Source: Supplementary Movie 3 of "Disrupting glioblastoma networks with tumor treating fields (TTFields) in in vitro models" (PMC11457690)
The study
The authors apply Tumor Treating Fields (TTFields: low-intensity, intermediate-frequency alternating electric fields) to several in vitro models of human glioblastoma, and examine tumor cell networks and the calcium signals of their cells.

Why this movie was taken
It tests the fields in a 3D model, a tumoroid grown from dissociated, freshly resected patient glioblastoma tissue. Cells are loaded with the calcium dye Rhod-2AM (red, brighter when calcium rises) and filmed by confocal microscopy at 37 °C. The same tumoroid is in both panels: left, "w/o TTFields", before treatment; right, "acute TTFields", after acute exposure in the Inovitro Live device. The study uses 200 kHz unless stated otherwise; acute recordings elsewhere in the study were made within 2 h of exposure. The methods give 1.52 s per frame and 10 min per recording; no clock is printed, and the exact span of this file is not certain. A tiny mark at lower right may be a scale bar; its length is not given.

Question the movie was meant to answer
What is the calcium activity of individual cells in the tumoroid like without the fields and after acute exposure, and does it differ between the two?

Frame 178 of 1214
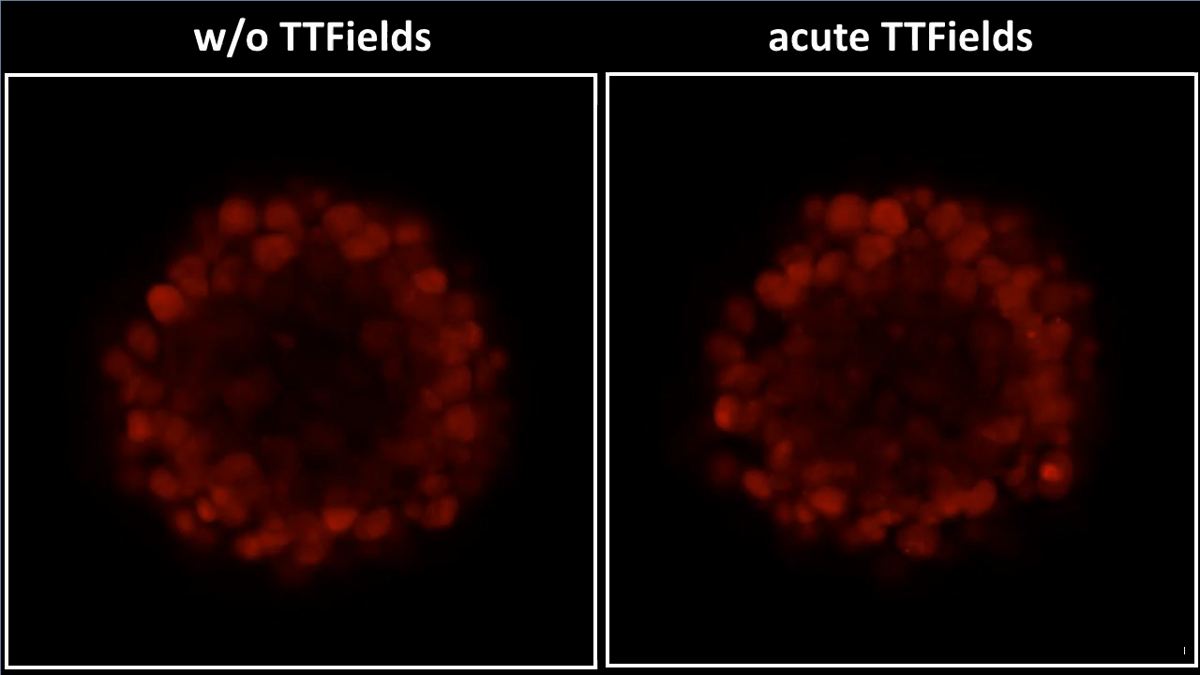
This tumoroid is a ball of patient glioblastoma cells that have re-aggregated after dissociation, probably with some non-malignant cells from the same tissue. Glioblastoma cells are known from other work to raise cytosolic calcium in transients, by releasing it from the endoplasmic reticulum and admitting it through membrane channels, then pumping it back. They can also pass signals through thin tumor microtubes and connexin 43 gap junctions, and a few pacemaker-like cells with rhythmic calcium activity can drive growth of the network [PMC11269341]. The experiment asks whether an acute alternating field alters this activity, perhaps by acting on membrane channels or on cell-to-cell coupling. The movie's title card gives 10 min recordings played at 20 times real speed, which at 30 frames per second is about 0.66 s of tumoroid time per movie frame.

In both recordings, rounded, closely packed cells form a Rhod-2 rim around a dim core. The core is not necessarily silent or dead, since dye and light penetrate poorly into a dense sphere. Rim cells differ in brightness, and after exposure one cell at the edge has an especially bright spot. Such differences could reflect calcium, dye loading, dye held in mitochondria or depth, and one frame cannot separate them. The sphere keeps its size and general form after exposure, so there is no gross disintegration. No microtubes are resolved, and activity must be judged from each cell's changes over time.

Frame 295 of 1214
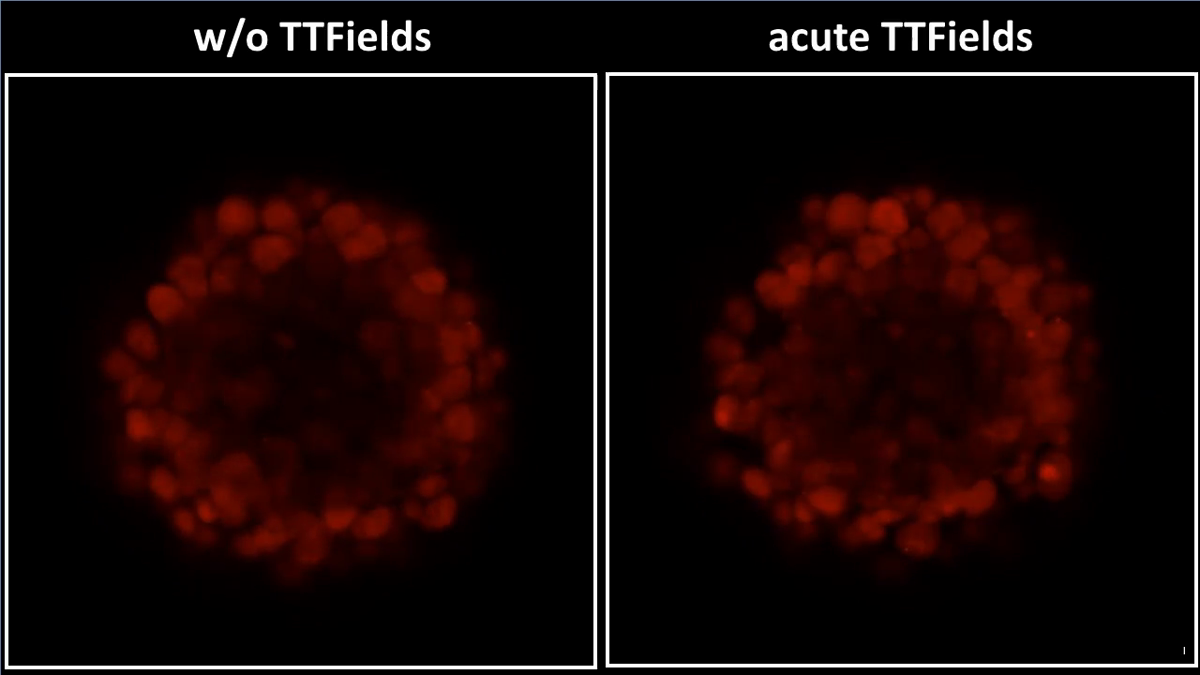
Before exposure, cells in the rim fire local calcium transients at different times. At the lower left of the sphere one inner cell rises first, and over the next 6 to 12 movie frames (4 to 8 s) the signal covers its neighbours toward the rim before fading; the cells are back near baseline within about 25 frames, as expected if calcium is released or admitted quickly and then pumped away. This outward order fits spread through gap junctions or a shared released messenger such as ATP. A single cell at the upper right also rises and stays up longer before fading. Two cells that stood out earlier, on the upper-left flank and bottom rim, dim, so part of their brightness was probably calcium.

After exposure, most cells hold steady, but a patch of a few cells on the lower-right inner rim fires strongly: its Rhod-2 signal rises by about half and falls again, staying above half-height for about 10 s. These cells can clearly still release or admit calcium. The bright spot nearby persists throughout, which favours retained dye or sustained high calcium over a brief transient. Activity looks sparser after exposure, but this interval is too short to separate a field effect from chance.

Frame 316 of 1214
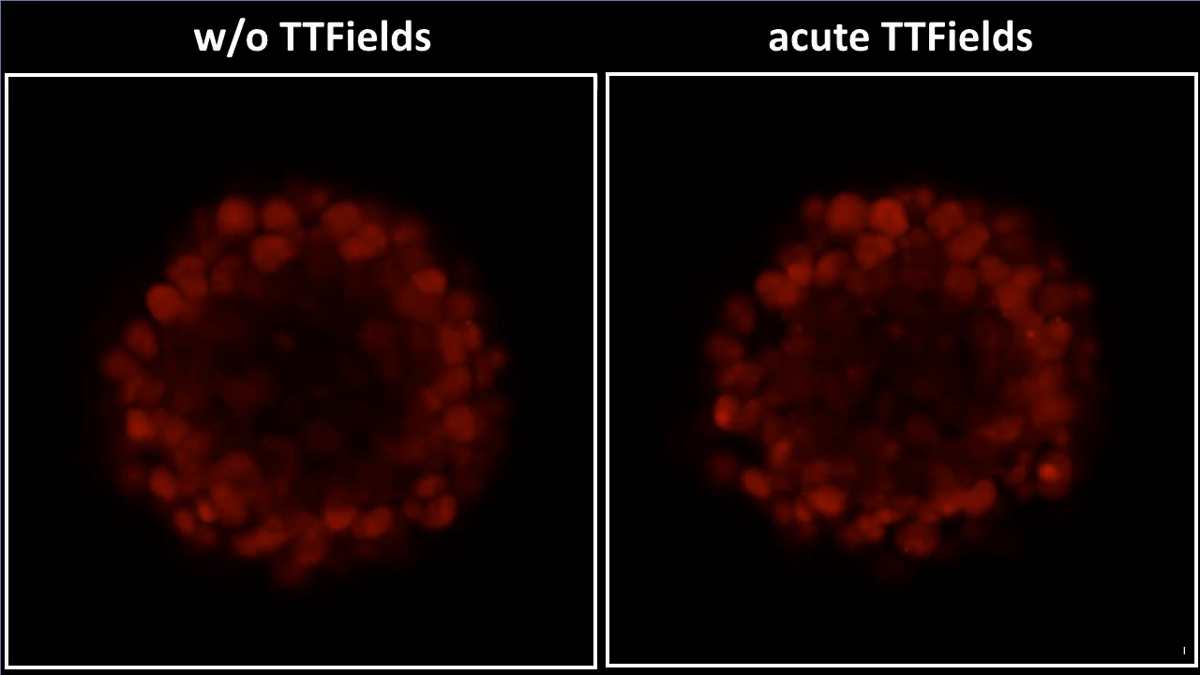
Both recordings are between clear calcium events. Before exposure, the lower-left group that fired together stays near baseline, so its cells do not fire again here. Calcium pumps and stores have probably restored resting levels, and any pacemaker-like cell among them would have to have a longer period than this. After exposure, the lower-right inner patch is also at rest and the bright spot at the edge persists, which still fits retained dye or sustained high calcium; one lower-left inner cell may rise by about a tenth, too little to call a transient.

The unexposed tumoroid therefore also has silent stretches, which weakens the earlier impression of sparser activity after exposure. This interval is only about 14 s, too short to estimate event rates. Cells that stay brighter than their neighbours without fluctuating probably differ in dye loading, depth or resting calcium, rather than in firing.

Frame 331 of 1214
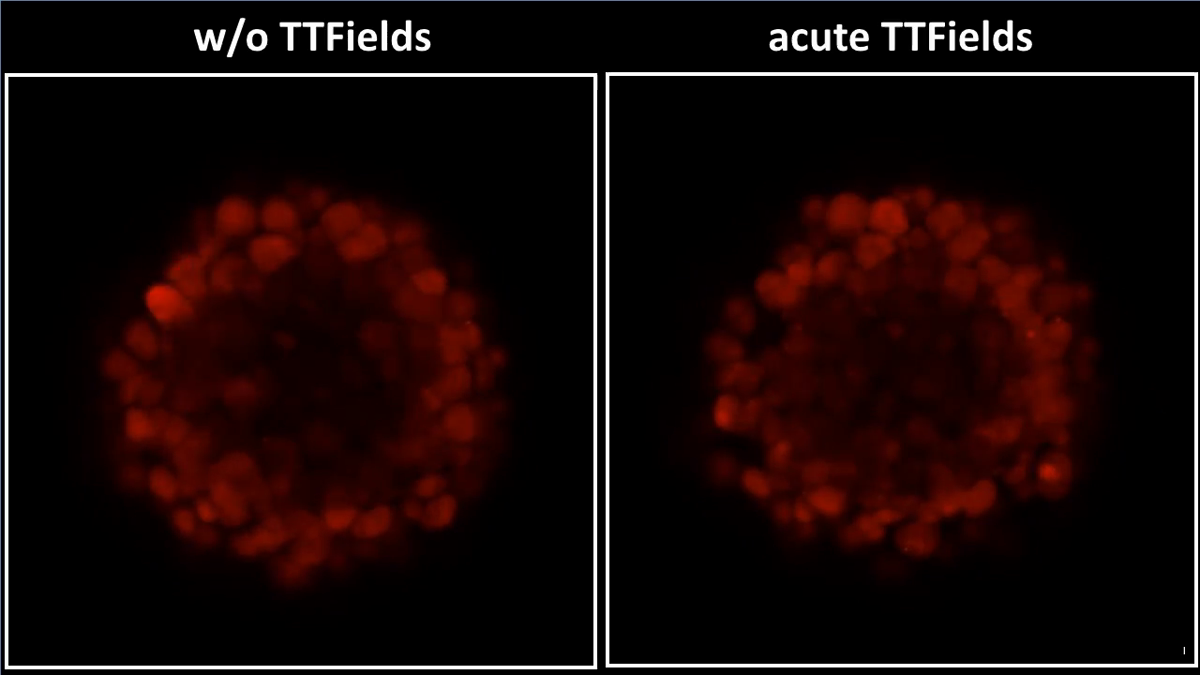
Before exposure, a whole patch of cells at the upper left fires together, from the rim well into the sphere, and the signal then passes to one more neighbour. Within three movie frames (2 s) two rim cells, the cell on their inner side and the dim region deeper in nearly double their Rhod-2 signal. The neighbour further down the rim climbs more slowly and peaks 3 to 6 frames later, as the first cells are already falling. At its widest the event covers about a tenth of the sphere's cross-section; by the end the first cells are near baseline and the last is still elevated.

The abrupt core fits tight gap-junction coupling or a shared trigger such as a burst of ATP, and the delayed edge fits slower recruitment. In cultured astrocytes, calcium waves likewise spread fast through gap junctions near the source and more slowly through ATP further out [PMC5640625]. Part of the deep haze could be light from bright cells outside the focal plane. As the patch fades, a few cells at the bottom tip and one inner left cell rise weakly, too far away to be obvious followers.

After exposure, no cell shows a clear transient. That contrast again suggests lower activity, but one local event cannot establish a field effect.

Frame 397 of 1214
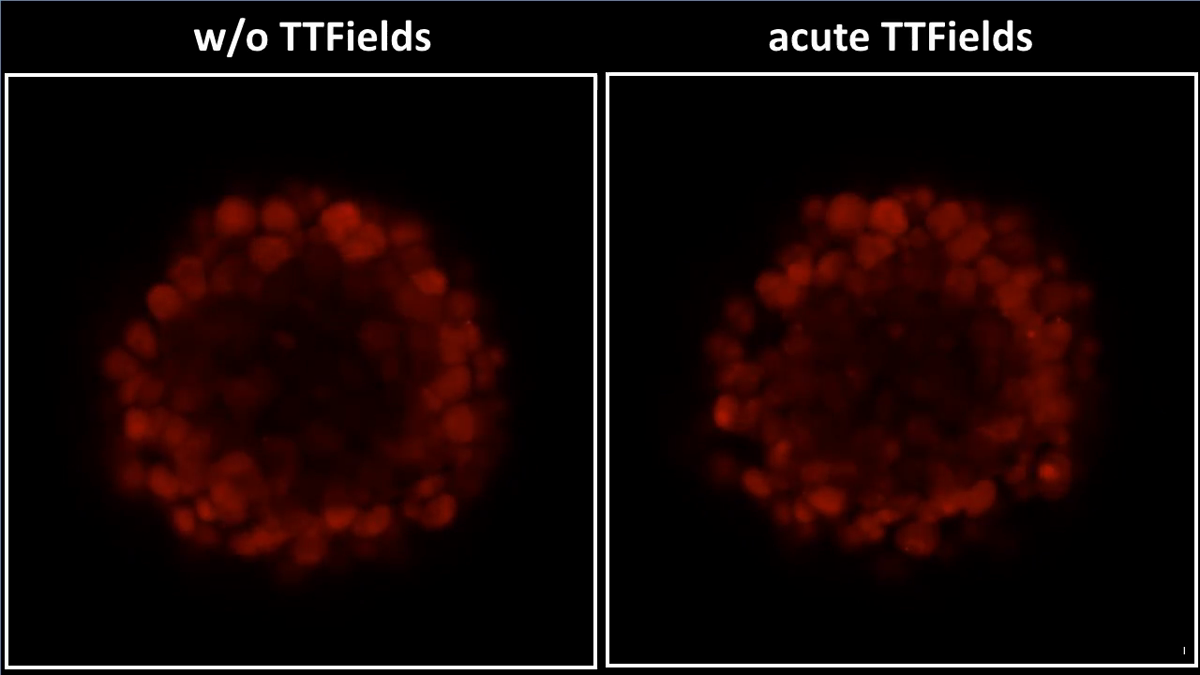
Before exposure, the tumoroid finishes one local calcium event and starts another elsewhere in the rim. The upper-left cell that was last to fire loses most of its Rhod-2 excess early, then stays near baseline, as expected when pumps return calcium to the stores or out of the cell. Its signal recruits no clear further neighbours, so that burst was self-limiting. Cells at the bottom tip rise a little at the start and dim again within about 25 movie frames, a small transient of their own.

Later, an inner cell at the upper-right part of the top rim brightens by about a third and peaks, and its outer neighbour rises more strongly and is still elevated about 14 s after that peak. The order fits slow signalling between neighbours, but independent firing remains possible.

After exposure, the lower-right inner patch fires again, as strongly as before and with the same brief time course, about 84 s after its first transient. Its cells therefore refill their stores or recover their channels, although two events do not yet make a rhythm. The other cells hold steady, so the difference lies in how few sites are active rather than in whether cells can fire at all.

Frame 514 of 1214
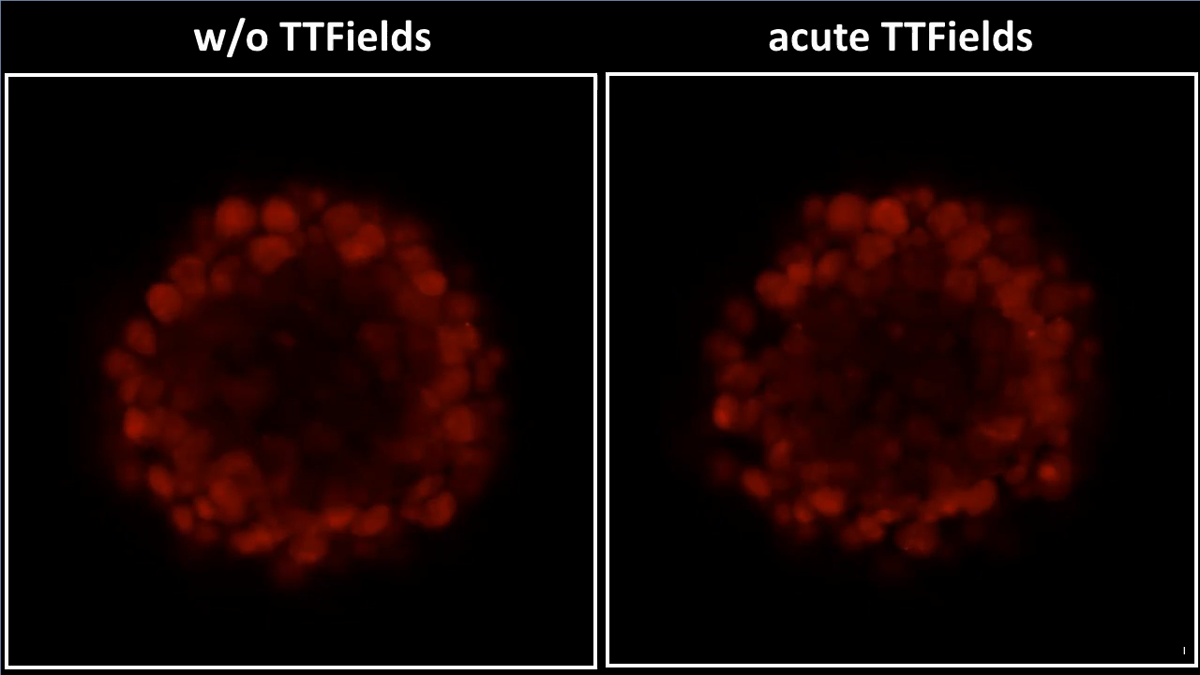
Before exposure, the tumoroid fires at two distant places at once. Just after the interval begins, a lower-left rim cell doubles its Rhod-2 signal within a few movie frames and its neighbours follow over the next 6 to 9 frames, while a cell on the right flank rises by half together with weaker neighbours. The coincidence could be chance, or a common input that this plane does not show.

The event at the upper-right part of the top rim reaches another cell: as the outer cell falls back, its neighbour further clockwise peaks about 20 s after it, then fades. The inner cell that rose first fires again, more strongly, about 80 s after its first peak. An upper-left rim pair and a group of inner left-flank cells also fire. A left-flank rim cell and a deeper cell inward of it rise together twice, about 45 s apart, so they may be coupled and rhythmic.

After exposure, the lower-right inner patch fires a third time, its signal rising by about half and returning to near baseline, some 90 s after the second. Three evenly spaced transients suggest a pacemaker-like site that still cycles after the field. A pair of upper-right inner cells rises by roughly a tenth. The nearby bright spot is dimming steadily rather than firing. Other cells hold steady: activity persists at fewer sites than before exposure.

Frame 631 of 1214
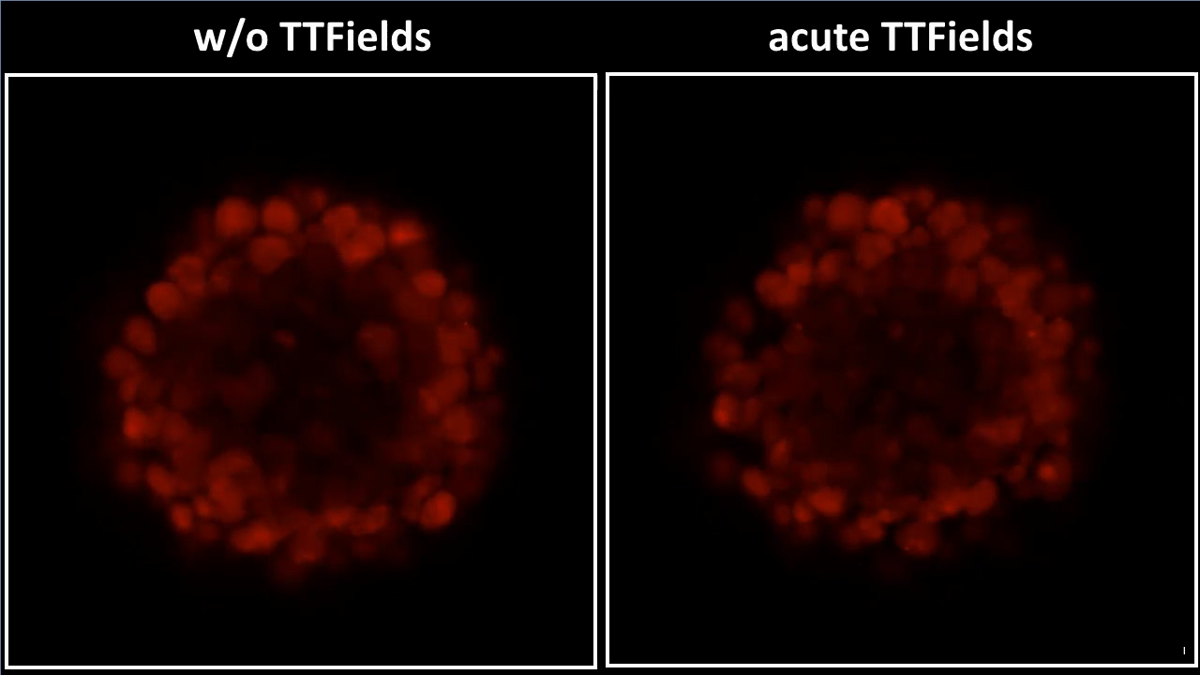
Before exposure, the tumoroid keeps generating local calcium transients, and the group at the upper-right part of the top rim repeats part of its earlier sequence. The outer cell rises first, then its clockwise neighbour flares as the outer cell falls back, a lag of about 18 s, close to the 20 s seen before. Repeating this order makes chance timing less likely and favours a slow relay through gap junctions or released ATP, although neither messenger is visible. The inner cell of the group fires between them, about 80 s after its previous transient.

Along the bottom rim, one cell brightens gradually and its neighbour joins near the peak; both then decline as calcium is probably pumped away. An upper-left rim cell fires around that peak and recovers within about 20 movie frames. It lies far from the bottom pair, so a sphere-wide trigger is unlikely. A right-flank cell also fires, and late on a lower-right rim cell and a cell deep on the right side rise.

After exposure, the lower-right inner patch rests through most of the interval and starts to climb again only at the end. One upper-left inner cell rises by about 15 percent for some 7 s. The retained Rhod-2 pattern argues against gross dye loss, and the contrast increasingly suggests reduced firing, but a single before-and-after pair cannot exclude effects of time or repeated imaging.

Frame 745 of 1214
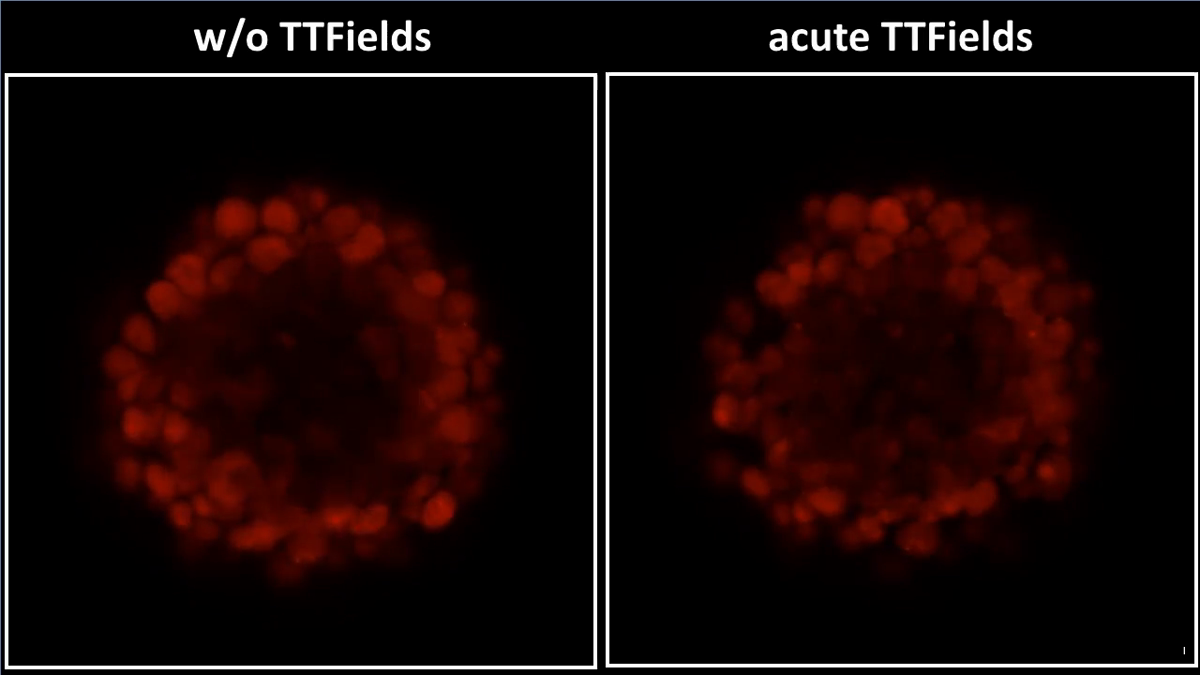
Before exposure, the deep part of the tumoroid fires. A cell well inside the right side doubles its Rhod-2 signal within three movie frames, a wide area of the core around it brightens more weakly, and all of it is back near baseline in about 12 frames, or 8 s. A small spot elsewhere in the core follows some 6 to 9 frames later. Core cells are therefore alive and excitable, although some of the diffuse rise may be light from outside the focal plane. The sharp rise over many cells resembles the earlier upper-left burst.

The rim stays active too. The outer and clockwise cells of the upper-right group return toward baseline early, and their inner neighbour brightens once more. Its four transients so far are 70 to 84 s apart, regular enough to suggest a pacemaker-like cell. A left-flank rim cell also keeps firing. Later, two adjoining cells on the right part of the bottom rim rise together and mostly recover within about 20 frames; by the end, cells on the left flank and upper-left rim are rising.

After exposure, the lower-right inner patch fires a fourth time near the start, again raising its signal by about half, roughly 95 s after the last. A pair of upper-right inner cells rises weakly for a second time. The field has thus spared one strongly rhythmic site, while the rest of the rim is quiet.

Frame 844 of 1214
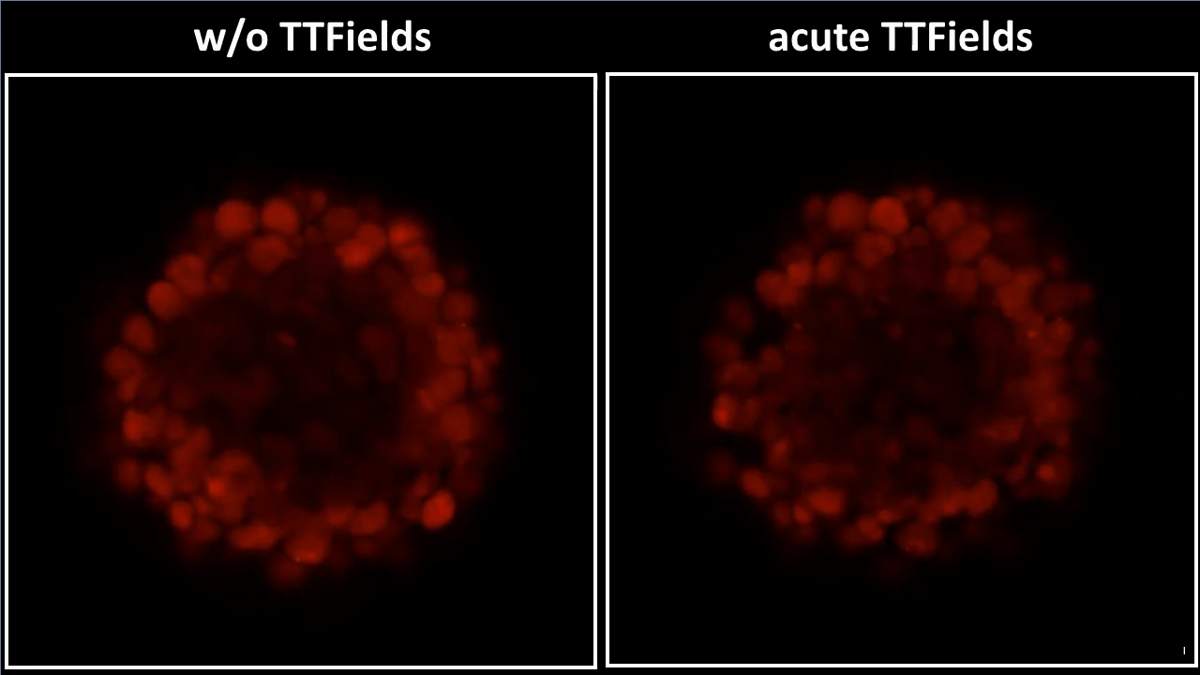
Before exposure, the tumoroid keeps firing in separate patches, and the upper-right group becomes active again. A cell on the top rim peaks and falls back before its clockwise neighbour climbs, the third time in this order, now with a lag of almost 30 s; that neighbour then rises a second time as the cell on their inner side joins. The outer cell has led its clockwise neighbour each time, which supports a slow relay between these two, while the inner cell seems to keep its own pace of roughly 80 s.

Elsewhere, a right-flank cell rises and recovers within about 20 movie frames, while a large cell on the upper-left part of the top rim stays high somewhat longer before calcium is pumped away. A left-flank rim cell fires twice more, about 45 s apart, with the deeper cell inward of it. By the end, adjoining cells at the lower left and at the bottom tip are raised, and the core begins to brighten around a small spot. The lower-left group fired together much earlier, so it remains excitable.

After exposure, the lower-right inner patch fires a fifth time, about 90 s after the fourth. This transient is lower and broader than the earlier ones, with roughly two thirds of the rise and nearly 20 s at half-height, so release or clearance may be weakening there. No other cell clearly fires.

